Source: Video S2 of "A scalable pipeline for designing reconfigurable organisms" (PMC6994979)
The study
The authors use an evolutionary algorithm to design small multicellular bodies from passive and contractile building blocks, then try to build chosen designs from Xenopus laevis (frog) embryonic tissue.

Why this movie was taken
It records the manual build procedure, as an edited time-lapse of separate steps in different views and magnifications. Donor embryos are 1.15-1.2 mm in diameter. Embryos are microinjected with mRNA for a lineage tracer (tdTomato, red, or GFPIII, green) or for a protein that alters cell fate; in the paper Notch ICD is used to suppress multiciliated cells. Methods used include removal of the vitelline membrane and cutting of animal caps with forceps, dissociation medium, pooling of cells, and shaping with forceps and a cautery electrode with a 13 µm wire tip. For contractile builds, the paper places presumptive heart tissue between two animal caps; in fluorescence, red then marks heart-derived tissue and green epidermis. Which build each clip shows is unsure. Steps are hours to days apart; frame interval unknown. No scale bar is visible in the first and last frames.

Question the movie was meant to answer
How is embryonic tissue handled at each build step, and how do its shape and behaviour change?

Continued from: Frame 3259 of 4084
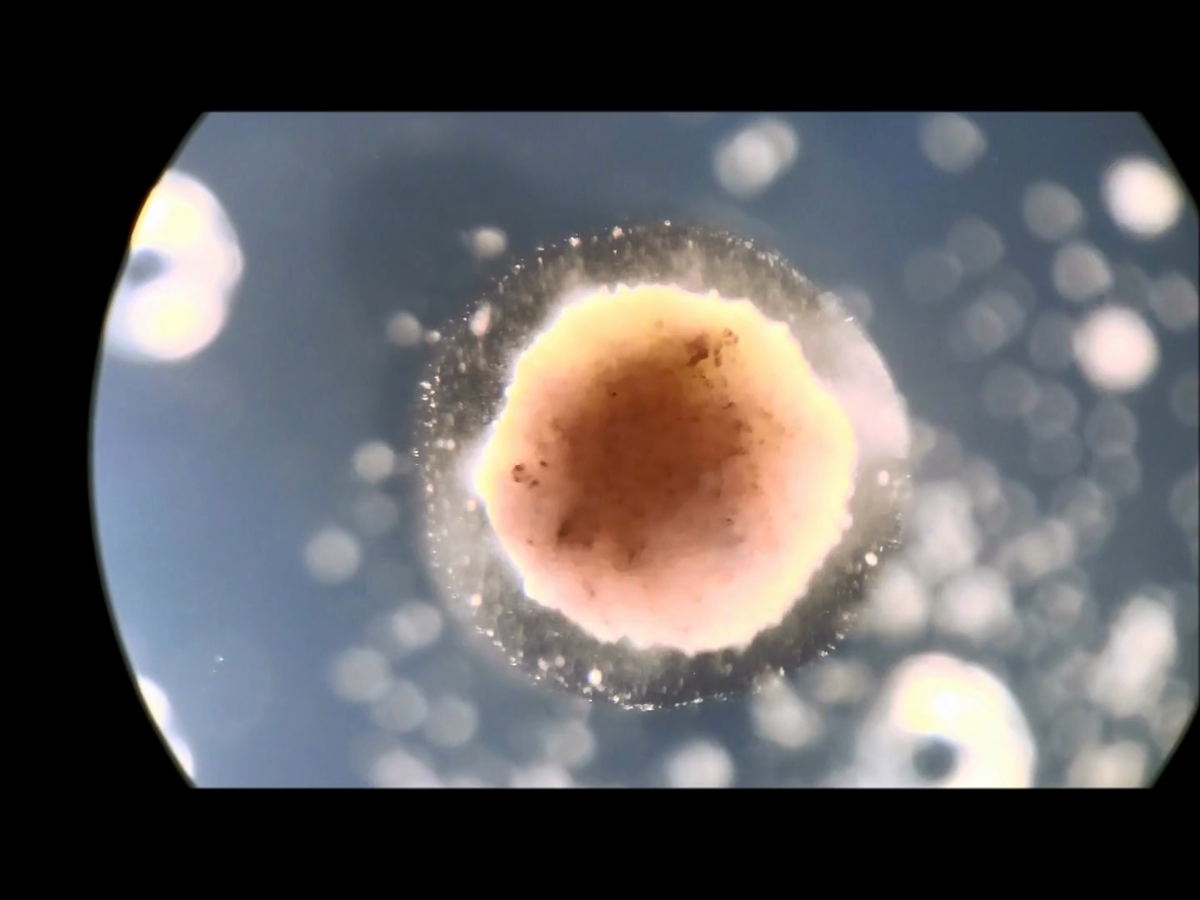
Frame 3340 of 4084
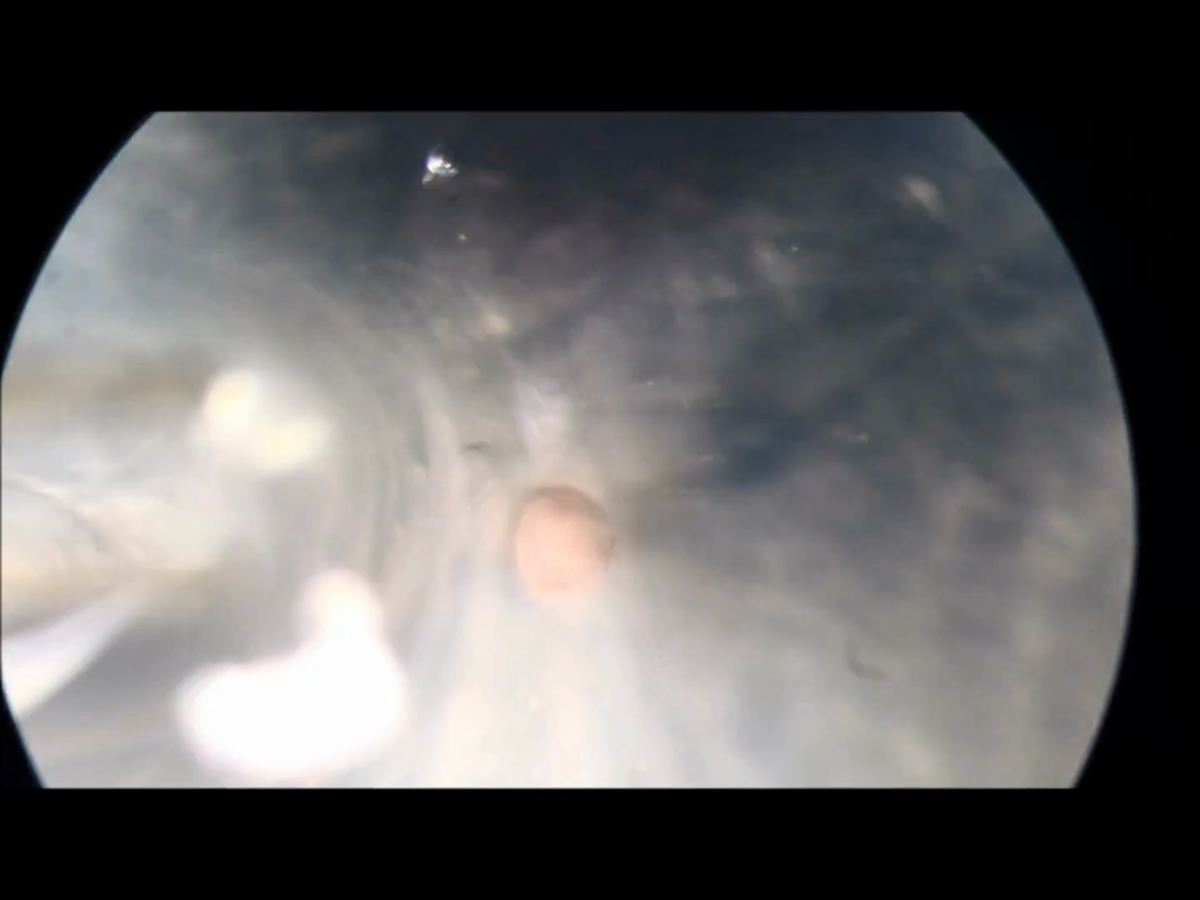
The aggregate has nearly stopped compacting. For most of this interval its diameter and bumpy edge barely change, the dark clusters keep their places, and the pale patch at the wall stays behind. This supports the earlier idea that cell adhesion and cortical tension have come close to balance with the packed cells' resistance, although the movie could simply be ending that recording.

The movie then cuts to a different preparation, with a small, smooth, slightly oval tissue and blurred tools beside it. Its even outline, without loose grains or scallops, indicates a far more cohesive body. If it came from such an aggregate, its cells have probably re-established firm contacts and minimised exposed surface, perhaps under a healed outer epithelium. That rounding happened off camera, and a sealed epithelium is not resolved. No scale allows its size to be compared with the mound. It is probably about to be shaped, but no cut or contact is visible yet.

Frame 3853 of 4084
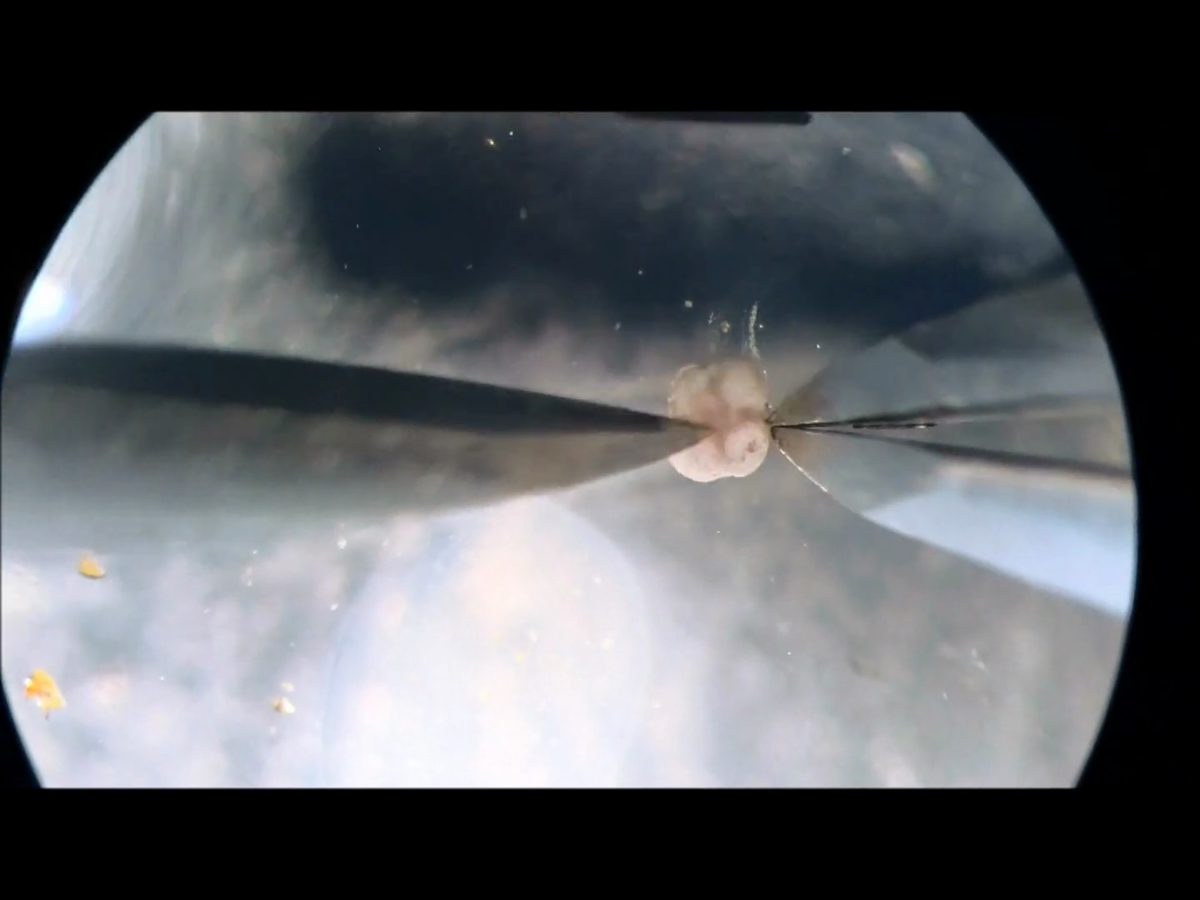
The rounded tissue is being sculpted into lobes, and its cells stay joined well enough to take cutting and pinching without falling apart. In sharper focus it is a smooth, round body with a few dark specks. Forceps steady it while a fine wire between two prongs, probably the cautery electrode, is laid across it repeatedly. Pale material is drawn out between the tools and a strand trails from the body, which is still nearly round when released but creased on one side. Heat would kill cells and coagulate protein along a narrow line; the creases may follow such lines, but no burn track is clearly resolved.

Forceps pinching then gives the larger change. One deep furrow crosses the body, then a second, so that a cross divides its face into four sectors. The tissue is released several times with this cross in place, its outline only slightly squared, and renewed pinching makes the lobes bulge more. Grains and thin strands are shed nearby, probably torn cells and extracellular material.

The grooves last through these brief releases, so the tissue does not spring straight back, either because cells along them were cut or killed, or because the packed cells flow slowly. Wound closure is not resolved. Cohesion and surface tension would still tend to round the lobes.

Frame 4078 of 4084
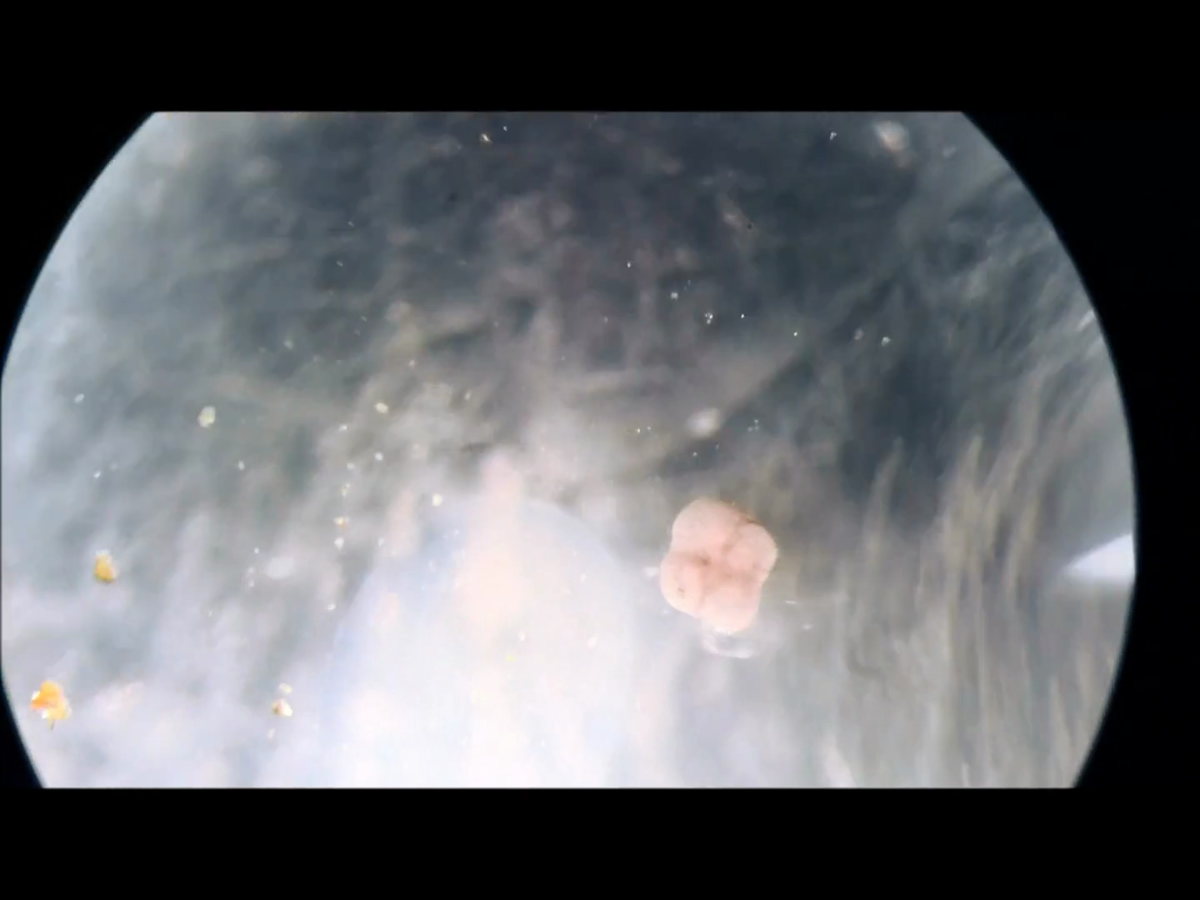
The cross-grooved tissue is turned into a clearly four-lobed body that stands on its own. Forceps keep turning it and pinching its margin. Let go early in this step it still looks almost round from one side, but after more pinching it stands free with a clover outline, and does so again after a final pinch. A torn strand, probably extracellular material and damaged cells, trails from it early on. At the end four rounded lobes remain, separated by notches and crossing grooves, with a translucent shred beside one lobe.

The body neither crumbles nor shrinks: its outline covers at least as much area as the round tissue did before sculpting, so pinching has probably rearranged and flattened the cells more than it has removed them. Cadherin adhesion probably holds the lobes together, while the packed cells' viscosity may delay the rounding that surface tension favours. Each release is too brief to show lasting stability or wound closure.

The four lobes suggest a legged design, but no beating or self-propulsion is visible, and neither heart tissue nor cilia can be identified without the lineage label.

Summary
Early Xenopus embryos can be taken apart and rebuilt because their cells adhere, contract and re-adhere. From frames 1 to about 307, embryos touched by an injection needle at or near the animal pigment stay round without visible leakage; mRNA delivery is not seen. Later embryos have finely speckled pigment, probably at late blastula to early gastrula stage. Forceps then pull off vitelline membranes (about 350 to 690) and cut out animal caps (about 700 to 1090), of which four collect. Between about 1100 and 1970 the pigmented superficial layer peels off as intact sheets while pale deep cells crumble, probably because calcium removal disables cadherins but spares tight junctions; the same separation is standard in other Xenopus work [PMC6994656]. The sheets are cleared away, the deep cells heaped (1970 to 2416) and pipetted into wells (2450 to 2820), where masses contract to a narrower, better-defined form. Restored adhesion and cortical tension are the likely drivers. A separate rounded tissue is then worked with a fine wire and forceps, gaining a cross of grooves by about 3685 and four free-standing lobes by 4061. The cuts hide hours or days, and continuity between preparations is inferred.

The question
The movie answers this partly. Handling is clear: needle contact (64 to 302), membrane removal and cap excision (350 to 1090), peeling of layers (1100 to 1970), clearing of sheets and pipetting into wells (1970 to 2820) and sculpting (3360 to 4070). The matching shape changes are also visible: embryos resist puncture, deep cells lose tissue form, aggregates contract, and a round body becomes four-lobed. Behaviour is covered only as cohesion and contraction of the mass. No beating, locomotion or completed wound closure is seen, and rounding into a smooth body happens off camera. No lineage signal or layering of heart tissue between caps is identifiable, so the build type stays unknown. Without a frame interval or scale, only relative changes can be given.

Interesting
First, the aggregate in the fuller well shrinks to about three-quarters of its starting diameter, fastest before the middle of its clip and then slowing almost to a stop, while cells at the wall stay behind (3004 to 3333). A sparser mass shrinks to about two-thirds of its diameter and has not slowed when its clip ends (2836 to 2997). This could mean tension transmitted through new contacts approaches a balance with packing resistance, sooner where cells fill the well; the clips may run at different speeds. I am fairly confident of the contraction, less of the cause. Blebbistatin, calcium chelation or C-cadherin knockdown, with side-view imaging and matched cell numbers, would separate contraction from adhesion and settling.

Second, small dark clusters sharpen within the fuller mass. They may be leftover superficial cells sorting together or constricting apically; confidence is low, since thickening could also darken them. Mixing labelled superficial cells into deep cells in known ratios would test this.

Third, the grooves and lobes persist through brief releases (about 3774 to 3816 and 4061 to 4082) although surface tension should round them, and the final outline is no smaller than that of the uncut body. Slow viscous relaxation, cell rearrangement during pinching, or cells killed along the grooves could explain it. The lobes are clear, their stability unknown. Hours of undisturbed imaging with membrane and death markers, with and without myosin inhibition, would show whether they last.

